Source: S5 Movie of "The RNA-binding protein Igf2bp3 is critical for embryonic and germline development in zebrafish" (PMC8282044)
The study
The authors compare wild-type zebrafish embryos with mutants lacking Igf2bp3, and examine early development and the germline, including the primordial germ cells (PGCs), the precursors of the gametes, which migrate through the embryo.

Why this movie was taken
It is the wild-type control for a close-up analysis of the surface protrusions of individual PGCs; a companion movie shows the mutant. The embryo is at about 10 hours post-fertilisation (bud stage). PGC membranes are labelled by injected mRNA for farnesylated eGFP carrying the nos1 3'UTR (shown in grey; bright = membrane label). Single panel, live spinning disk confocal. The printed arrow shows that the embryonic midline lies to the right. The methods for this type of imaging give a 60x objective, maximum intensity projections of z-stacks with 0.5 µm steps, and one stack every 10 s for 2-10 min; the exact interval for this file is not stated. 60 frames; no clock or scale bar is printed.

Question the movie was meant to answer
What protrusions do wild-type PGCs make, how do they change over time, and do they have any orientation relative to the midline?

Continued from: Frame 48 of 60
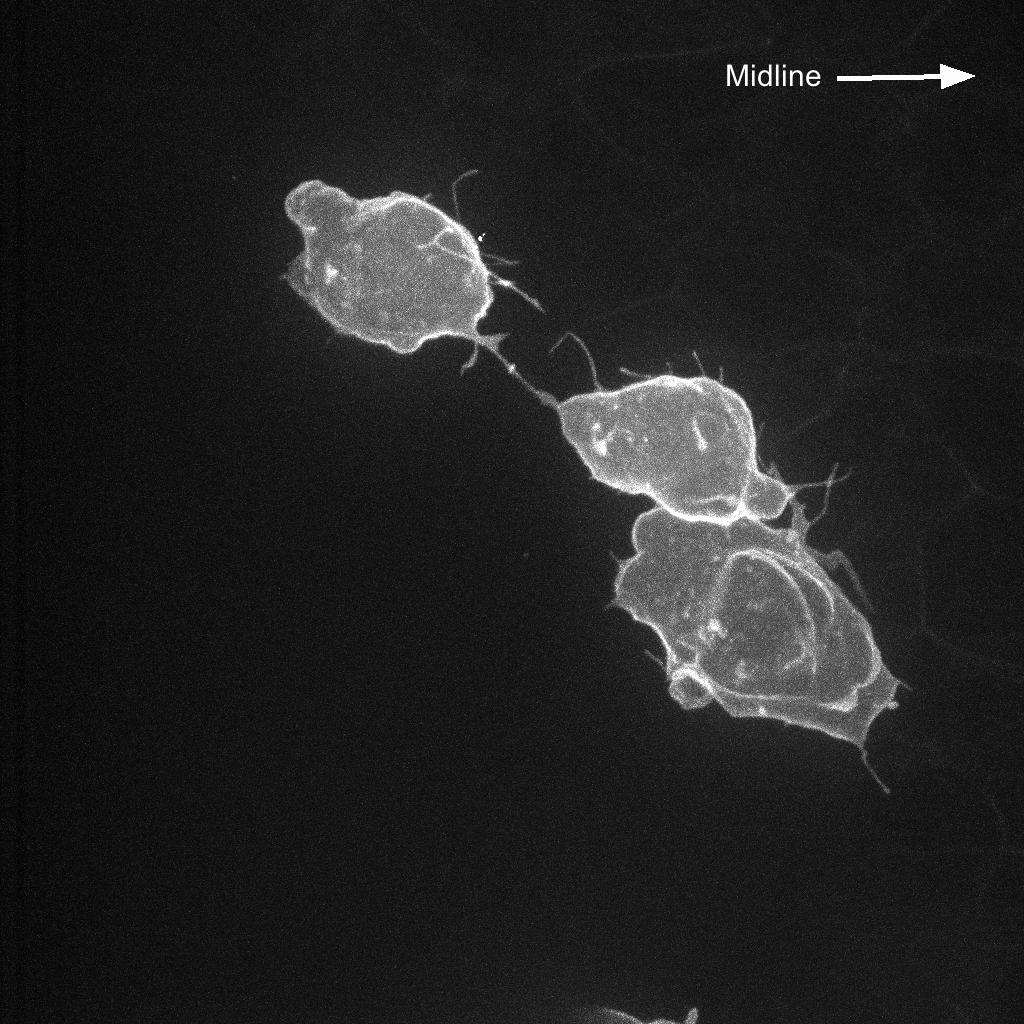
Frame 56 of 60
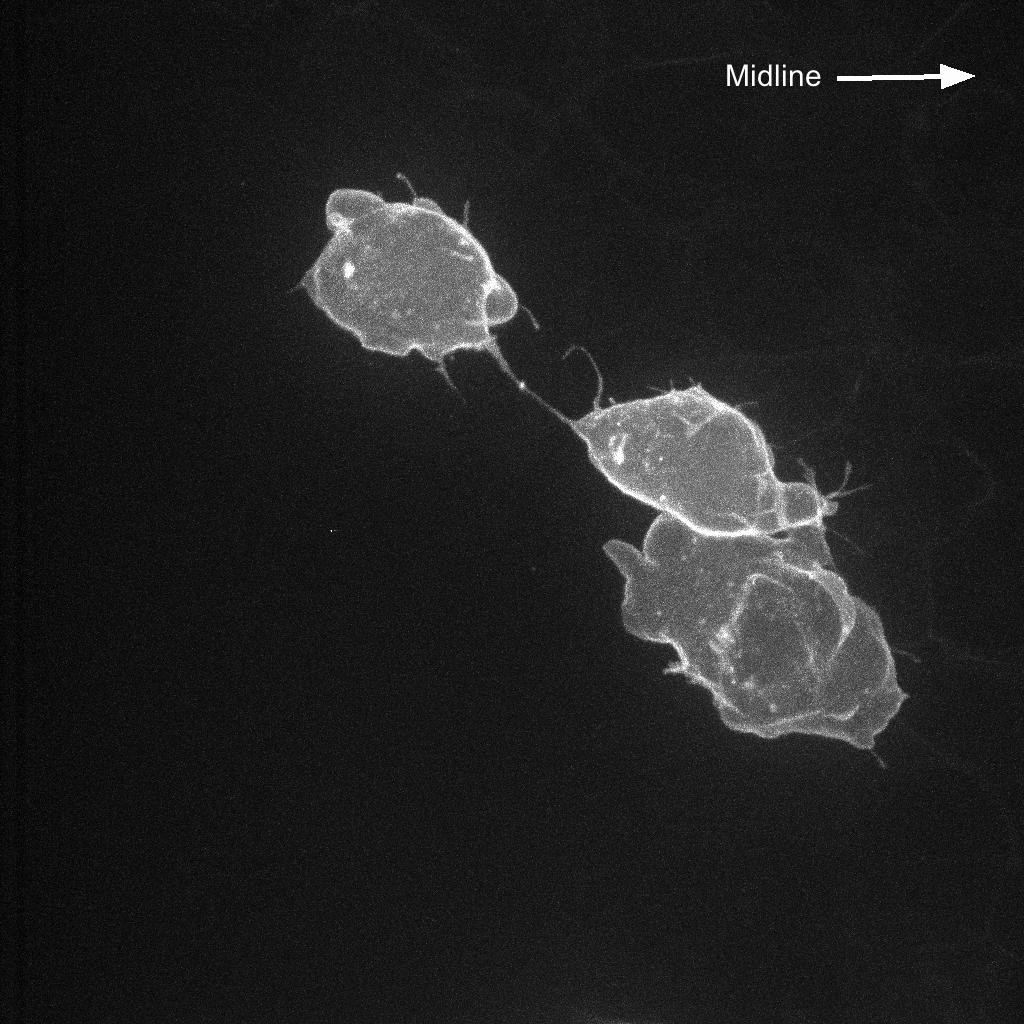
The central PGC now reuses one front instead of switching sites. Its small midline-facing bleb crumples into a wrinkled cone, and a new round bleb then inflates from the cone's tip, leaving membrane lines behind it. Cortex probably rebuilt under the first bleb while the next detachment occurred ahead. The bleb tip gains more ground midward than the tapering rear, and the large neighbour's midward end barely moves. This is the first hint of stepwise advance, though some tissue drift remains likely.

Inside this cell, the bright fold opens into a widening arc, thins and fades. That fits membrane unfolding, or a bleb spreading along the viewing axis.

The outlying PGC resorbs its far-side bleb, grows another nearby and quickly adds a midline-facing one, so it still lacks a stable front. The large neighbour's outward flank turns angular and extends a filopodium away from the midline before lobes swell on either side, showing both protrusion types at one site. The beaded thread persists without clear shortening.

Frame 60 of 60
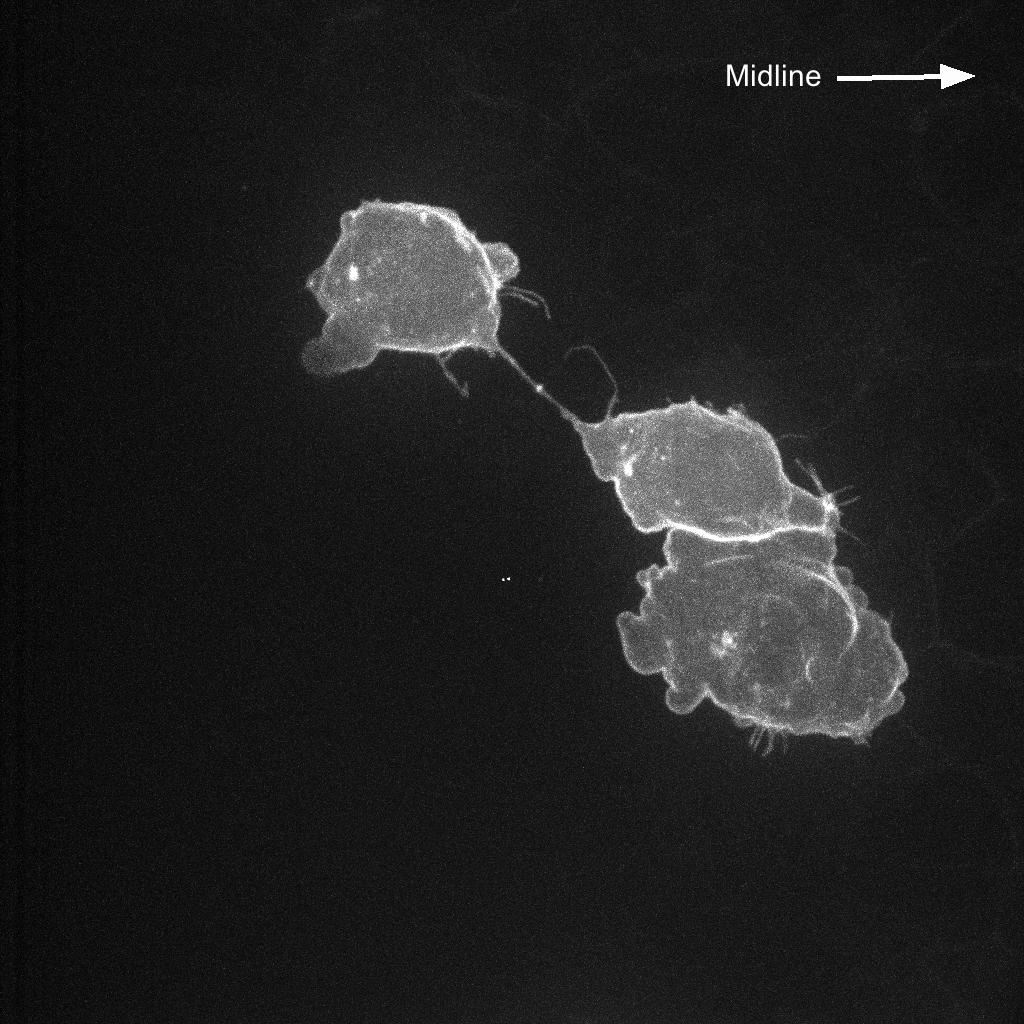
The wild-type PGCs end the movie still swapping fronts. The central cell draws its midward bleb into a narrow cone, but this time no bleb forms beyond it and the tip stays put. Instead, it blebs on its rear flank into the cleft beside the large neighbour, merges that bulge into its body, then swells near the thread. My hint of stepwise advance is therefore not confirmed.

The outlying PGC absorbs one midward bleb while another appears beside it within a frame, then begins shrinking next to lengthening filopodia. A larger far-side bleb inflates meanwhile. The large neighbour buds several blebs outward and extends a filopodial tuft.

Its enclosed inner contour largely fades, leaving one long arc. This weakens my overlapping-PGC reading in favour of unfolding membrane, though altered imaging depth could contribute. The beaded thread persists unbroken, its identity unresolved.

Overall, these PGCs combine short-lived blebs, which form on every side, with filopodia. On the outlying cell, the one whose whole edge can be followed, nearly all filopodia rise from the midline-facing side or the flanks and hardly any from the far side, whereas new blebs form there readily. The large neighbour's outward filopodia show that this bias is not universal.

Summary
These wild-type PGCs keep remodelling their surfaces while moving gradually toward the midline. Probably, actomyosin contraction pressurises the cytoplasm, membrane gives way where its hold on the cortex is weak, and rebuilt cortex flattens the bleb; actin polymerisation extends filopodia separately. Only membrane is labelled, so these mechanisms come from other work.

Times are frame numbers; at the slowest plausible rate (10 s per stack) the movie covers about 10 min. Filopodia dominate in frames 1–2, helped by poor depth coverage in frame 1. A bleb inflates by frame 4, blebbing bursts by frame 17 and continues to the end. The central cell sustains one lateral bleb from about frame 32 to 46, moves its active site by 48, and by 56 seems to build one bleb ahead of another, but stalls by 60. The outlying cell never keeps a stable front. The PGCs end nearer the midline by about half to two-thirds of the outlying cell's length. Somatic cell boundaries move the same way by about half that length, throughout the movie and not only early, so tissue convergence can account for most of the displacement. In other work, zebrafish PGCs alternate polarised runs with apolar phases in which they protrude on all sides without migrating (PMC8260996); that would fit much of what is seen here.

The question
Partly answered. The three main wild-type PGCs make two protrusion types: rounded blebs, most lasting a few frames, and thin, sometimes branched filopodia, some of which outlast the blebs beside them. Both can occur together on one cell (frames 10, 32, 48, 60). A fourth PGC, only partly in view, instead grows thick, branched finger-like extensions (13–25) that thin and shorten by 40.

Orientation differs between the types. On the outlying cell, about 60% of filopodia detected across the movie fall in the quarter of its edge facing the midline and only about 3% in the opposite quarter. This agrees with other work in which PGC filopodia are enriched at the front by the Cxcl12a gradient (PMC4397908). Its new blebs show no such bias and form most on the far side (10, 17, 48, 60). The central cell blebs repeatedly midward (25, 40–56) but also at its rear (22, 58–60), and the large neighbour puts both blebs and filopodia outward (48–60). So blebs are not exclusively midward, and filopodia are biased on one cell but not all. The detections are repeated views of few filopodia, and some may be missed where they overlie a cell. In the mutant companion movie, one brighter PGC makes larger blebs on all sides, with filopodia in several directions; single cells cannot establish a genotype effect. That would need counts and angles from many cells, corrected for tissue drift.

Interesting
1. A thread with a single bead joins the outlying and central PGCs throughout. The span between the two cells grows by about half, mostly before frame 15, without breaking it. It could be a cytokinetic bridge, retraction fibre or filopodial contact. Wild-type PGC filopodia last about half a minute on average (PMC4397908), so the thread's persistence, with the lasting bead, modestly favours a bridge. Test: track the cells back to division, label midbody proteins and microtubules, and cut the thread by laser to see whether it recoils.

2. Bright internal membrane patches persist in all three cells. In the outlying and central cells they stay mostly on the side away from the midline (32, 48, 60), even while blebs change direction. This could be a recycling compartment or Golgi marking a steadier polarity than the blebs do, or rear membrane folds. With the outlying cell's midward filopodia, it suggests a polarity that the blebs ignore. Low confidence, with two cells. Test: co-label Golgi, Rab11 and centrosomes, and map them against drift-corrected movement.

3. The large neighbour's curved inner contours enclose a body (10), nest (48), then largely fade (60). They could be folded membrane feeding blebs, a cell body edge overlain by broad blebs, or an overlapping PGC; I cannot decide. The outline covers very roughly twice the outlying cell's area, which would suit two cells or one flattened cell. Test: inspect single z-slices, label nuclei, and photoconvert one cell.

